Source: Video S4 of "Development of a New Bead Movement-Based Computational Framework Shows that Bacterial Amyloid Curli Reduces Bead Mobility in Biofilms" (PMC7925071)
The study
The authors add 1-µm fluorescent glyoxylate beads to biofilms of Enterococcus faecalis, Escherichia coli, Salmonella Typhimurium and csgBA mutants lacking the amyloid curli, and build software to analyse bead trajectories in 3D over time.

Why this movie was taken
It is one of six time-lapses, one per biofilm type. The file has no caption and the text cites the videos inconsistently. By file order it is probably a curli-containing wild-type biofilm on a coverslip, most likely E. coli UTI89, but wild-type S. Typhimurium or a curli mutant cannot be excluded. Green is SYTO 9, which stains bacterial DNA, not whole cells or matrix; red is the beads. Single panel: tilted 3D rendering of a confocal stack in a box with axis ticks. Stacks had 0.5-µm z steps through about 18-20 µm, original pixels 0.48 µm. Each stack took about 50-60 s; 20 frames, about 18-20 min in total. No clock. Fast beads can look elliptical because slices are taken one after another.

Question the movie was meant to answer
Do the beads and the biofilm move during imaging, and if so, how much and where?

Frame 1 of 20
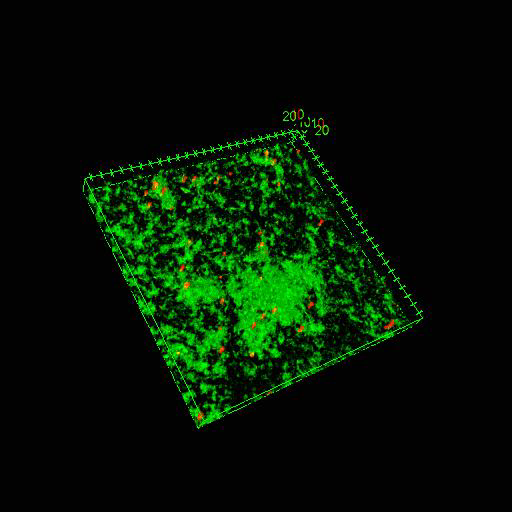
This is a surface-attached bacterial community, probably curli-producing E. coli, although the file does not settle the strain. In such biofilms, cells divide in place and secrete a matrix; in E. coli and Salmonella, curli amyloid fibres (often with cellulose) tie cells to one another and to the surface, making a soft, viscoelastic solid crossed by fluid-filled gaps. SYTO 9 reports only the bacteria's DNA, so unstained spaces could hold matrix, liquid or both. The 1-µm beads, about as wide as a cell, are passive probes: a bead gripped by matrix or wedged among cells should stay put or travel with its neighbours, whereas a loose one should diffuse or drift with fluid.

At the start, the community is patchy. Bacteria have built one large, dense cluster with a smaller one beside it, probably microcolonies, while elsewhere they form small clumps separated by DNA-poor gaps. A few dozen beads are scattered through this landscape, some over or within the large cluster, others at its margins or among sparse cells, so both settings will be sampled. In this tilted projection, overlap does not prove embedding. Several beads look elongated, which could mean movement during the slice-by-slice scan, but touching beads or axial blur would look similar; one frame cannot establish motion.

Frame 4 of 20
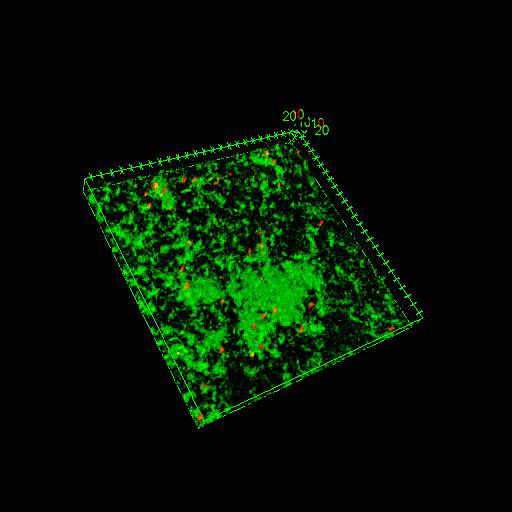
The biofilm is holding most beads like a soft solid while a few move freely through or above it. Over these three intervals, roughly three minutes, the large cluster and its neighbour keep their outlines, and the beads over them and at their margins stay in place, as expected if matrix or packed cells anchor them. These held beads keep the same elongated shape, so axial blur, not movement, probably explains most of the elongation I noted at the start.

One bead, if it is the same particle throughout, travels many diameters toward the large cluster in the first interval, then slows sharply and nearly stops just outside it. Probably it drifted or diffused through liquid until cells or matrix caught it. Two beads appear at frame 3, one in the gap beside the cluster and stretched along a different axis, consistent with movement during the scan; both places are empty by frame 4, when beads appear elsewhere, including the cluster's lower tip. Their identities cannot be linked securely.

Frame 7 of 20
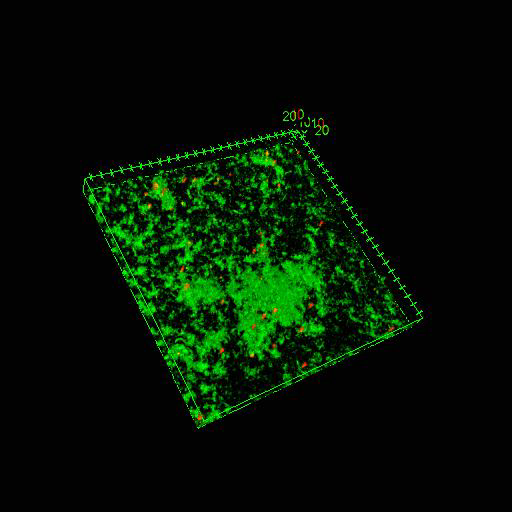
The biofilm stays mechanically solid while loose beads wander beside it. Over roughly three minutes, the large cluster, its neighbour and the beads over them keep their arrangement. Since the start the held beads have shifted together by only about a micrometre, which suggests slight stage or focus drift and fits beads gripped by matrix or packed cells.

Movement is concentrated in the DNA-poor gap beyond the large cluster's lower tip. The bead at that tip is gone by frame 5, when one appears beside the adjacent small clump. If it is the same bead, it hopped off, then lingered there through frame 7, stretched sideways in frame 6 and compact in frame 7, as if loosely tethered or hindered. Farther out, beads turn up in new places each frame. A free 1-µm bead in water would wander about ten micrometres per minute, so diffusion explains much of this. Yet most steps that can be linked lead away from the smaller cluster, so slow fluid drift may add to it.

The bead beside the small outcrop above the large cluster, probably the one I called nearly stopped, still creeps a few diameters toward the outcrop, so it was slowed rather than captured.

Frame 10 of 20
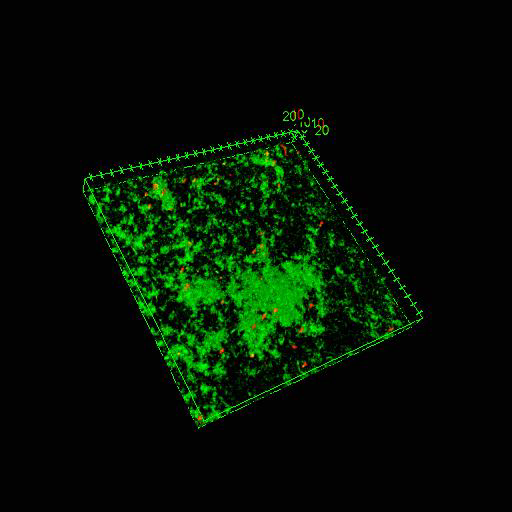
The biofilm still behaves as an anchored solid, while one loosely held bead apparently escapes into the gap beside it. The large cluster, its neighbour and the beads over them keep their positions. The bead beside the small outcrop, which I said was slowed rather than captured, also stays put throughout these three intervals, so it now looks caught, probably by cells or matrix.

The bead near the small clump at the cluster's lower tip shifts a few diameters, appears stretched sideways in frame 8, and shifts back in frame 9. By frame 10 that site is empty and a bead lies many diameters farther into the gap. If it is the same particle, local jostling followed by a long jump suggests hindered motion, then release; a free bead should have wandered away sooner. The jump leads away from the smaller cluster, as most earlier moves did.

A long, curved streak appears near the far corner only in frame 10, probably one bead moving as successive slices were scanned. That extends visible mobility beyond this gap, though one streak does not give a direction of travel.

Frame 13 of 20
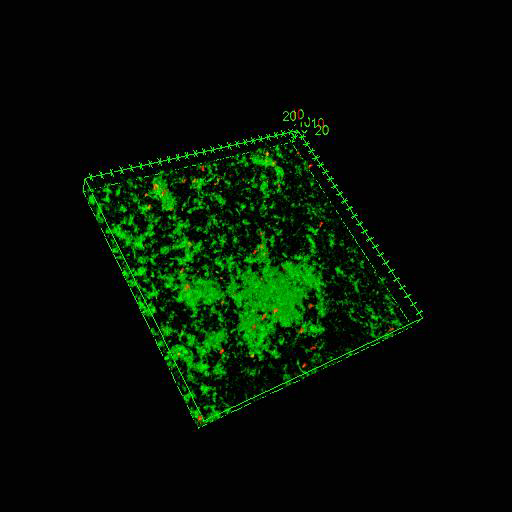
The biofilm keeps its mechanical grip while a few loose beads roam around it, some possibly coming to rest. Both clusters hold their shape and most beads over or among cells stay put, including the one beside the outcrop, so its capture has now lasted about six minutes.

In the gap beyond the large cluster's lower tip, one bead moves many diameters outward over two intervals, then barely shifts between frames 12 and 13, while another close by stays put throughout. DNA-poor areas therefore are not uniformly fluid; unstained matrix or the coverslip probably holds beads there too. The far-corner streak is followed by a bead nearer the edge that stops by frame 12, if it is the same one.

A bead appears at the large cluster's upper margin, then over the cluster, where only a faint spot remains; landing or passing overhead are both possible. At the back edge, a long streak in frame 12 projects beyond the cell layer's footprint, suggesting a bead in liquid above it; the compact bead nearby in frame 13 may be that particle.

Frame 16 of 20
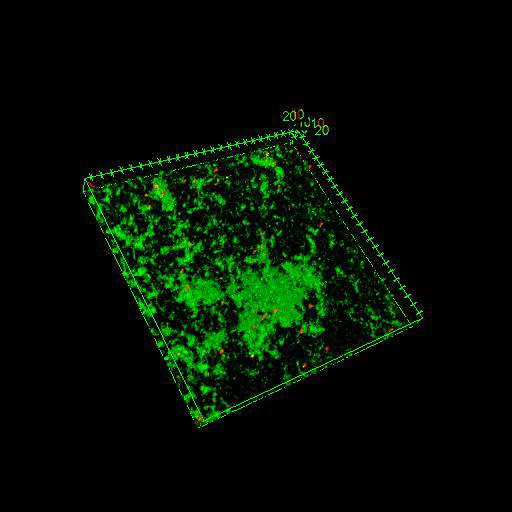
The biofilm still holds as a solid while its stained cells dim and a loose bead keeps moving beside it. Both clusters keep their shape and most beads stay put, so about fifteen minutes have brought no obvious growth or deformation. Sparse cells beyond the large cluster have lost nearly half their SYTO 9 signal since the start, the large cluster under a fifth; bleaching, focus drift or departing cells could each contribute. The bead beside the outcrop has now been held for about nine minutes.

In the gap beyond the large cluster's lower tip, the bead I suggested was coming to rest moves again, so it was not held: it takes steps of roughly 3, 5 and 8 µm, ending farther from the cluster. Its neighbour stays fixed. These steps are only a little shorter than free diffusion would give, so they need no extra drag, and three do not separate slow drift from random motion.

The compact back-edge bead jumps several diameters by frame 14, then barely shifts through frame 16, consistent with lodging near sparse cells there. A stretched bead appears at the opposite back corner only in frame 16, probably a mobile one entering the volume.

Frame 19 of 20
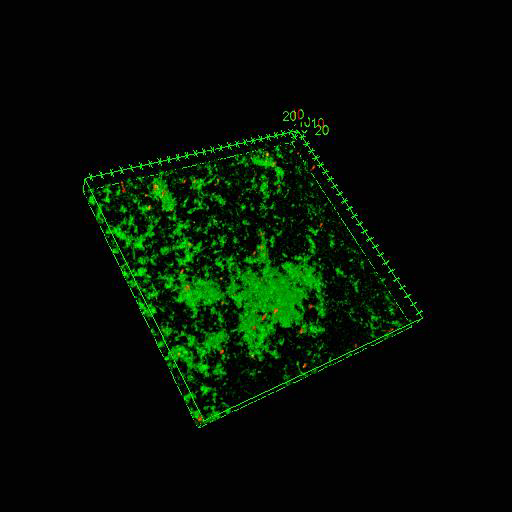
The biofilm's solid framework is unchanged after roughly eighteen minutes, but holding a bead in place for a while does not mean the biofilm has captured it for good. Both clusters and the beads over them keep their positions, and the bead beside the outcrop has now been held for about twelve minutes.

Along the back edge, the bead I described as lodging near sparse cells has left by frame 17, so it was only paused, perhaps by weak contact with cells or matrix. A dimmer bead appears nearly 20 µm farther along in frame 17, and a fainter one about as far again in frame 18; these may be the same particle, leaving focus as it travels. In the gap beyond the large cluster's lower tip, the roaming bead takes three more outward steps of about 8 to 14 µm while its neighbour stays fixed. Such persistence favours slow local drift, though chance diffusion is still possible.

At the opposite back corner, beads change position each frame, and one is drawn into a two-part streak by frame 19, probably because it moved during the scan. The moves here, along the back edge and in the gap lead broadly the same way across the field, so the fluid itself is probably creeping past stationary cells.

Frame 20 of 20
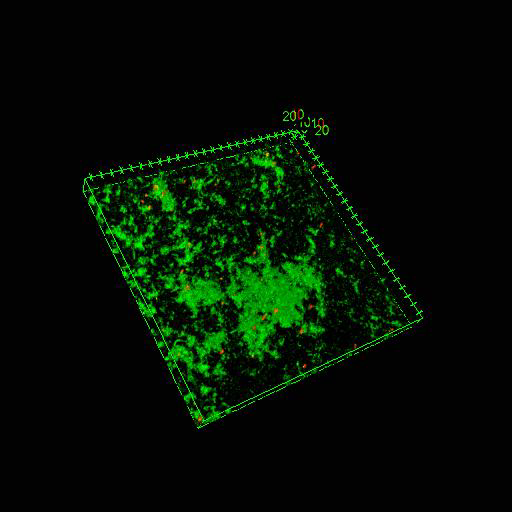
The biofilm ends the movie as it began, a fixed framework with a few beads loose around it. In this last interval the mobile bead at the opposite back corner is probably the one that changes: its two-part streak is gone, and a compact bead now sits about 20 to 25 µm away, beside the small cell cluster and between two beads that have not moved. It may have just met cells or matrix, but one frame cannot separate capture from a pause, as the back-edge bead showed.

What is probably the roaming bead in the gap barely shifts this time. It has still travelled roughly 60 µm one way in ten minutes, more than free diffusion would usually give, so a pause during slow fluid drift fits better than diffusion alone.

Over about 19 minutes, then, both clusters and most beads keep their arrangement, including the bead beside the outcrop, apart from a shared shift of about 2 µm that stage or focus drift could explain. Larger motion is confined to a few beads in gaps and along edges. Matrix adhesion or cell packing could provide this grip; this movie alone cannot assign it to curli.

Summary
The bacterial community acts as a stationary framework with liquid beside and above it. Adhesion and cell packing probably hold most beads, while loose ones move through gaps and along edges. From the start to about 19 minutes, both dense clusters keep their shape and most beads keep their neighbours. Within the first 6 minutes a bead reaches the small outcrop above the large cluster and then stays. Another, in the DNA-poor gap, is present by frame 7 and also stays through frame 20; a third comes to rest near the far corner at frame 12 and barely moves afterwards.

Between about 6 and 9 minutes a bead by the cluster's lower tip appears to jostle, then leave. What is probably one bead roams outward through the gap from about 9 minutes to the end, covering roughly 60 µm with pauses. A back-edge bead pauses for minutes, then apparently moves on.

Held beads also share a small displacement, about 2 µm in all, that builds up steadily across the movie. Stage or focus drift explains this more readily than biofilm flow.

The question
Partly answered. Frames 1, 7, 13, 16 and 20 show most beads fixed relative to the clusters, apart from the shared shift: about nine in ten bead detections still have a bead at the same place six frames later. The biofilm therefore does not visibly deform or flow at this resolution. A few beads travel tens of micrometres, mainly in the gap beyond the large cluster and along the back edges and corners; the gap bead's positions in frames 13, 16 and 20 are clearest, if it is one particle. Depth, exact distances and bead identities remain uncertain in a tilted projection sampled every minute.

Holding is not universal in this study. In two sibling movies, of more even cell layers, only about a third of bead detections have a bead at the same place six frames later, whereas in another clustered biofilm essentially all do. The strains are not labelled, so this contrast cannot show whether curli cause the holding.

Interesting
First, loose beads in separate places move broadly the same way, from the smaller cluster's side toward and past the large one: about 22 of 25 step-by-step links have that direction. Held beads do not follow, so the liquid probably creeps at several micrometres per minute past a fixed biofilm. I am moderately sure, because links are inferred and only about seven beads contribute. Faster imaging of beads in the liquid, with evaporation and heating controlled, would test it.

Second, sparse cells beyond the large cluster lose about half their SYTO 9 signal between frames 1 and 20, while the large cluster loses a fifth and the smaller one less. The fading is clear, but not its cause: bleaching, focus drift or departure of loosely attached cells. Held beads dim by about a third, favouring an optical contribution, but do not clearly dim more on that side. Imaging with fewer scans, focus lock and a second cell marker would separate these.

Third, one bead stays in a DNA-poor gap from frame 7 onward while another moves past, and some beads pause for minutes before leaving. Unstained matrix or direct coverslip adhesion could hold the first, and weak, reversible contacts could cause the pauses; both causes are guesses. Curli and cellulose stains, beads on bare coverslip, and dwell times in wild type and csgBA mutants would test them.

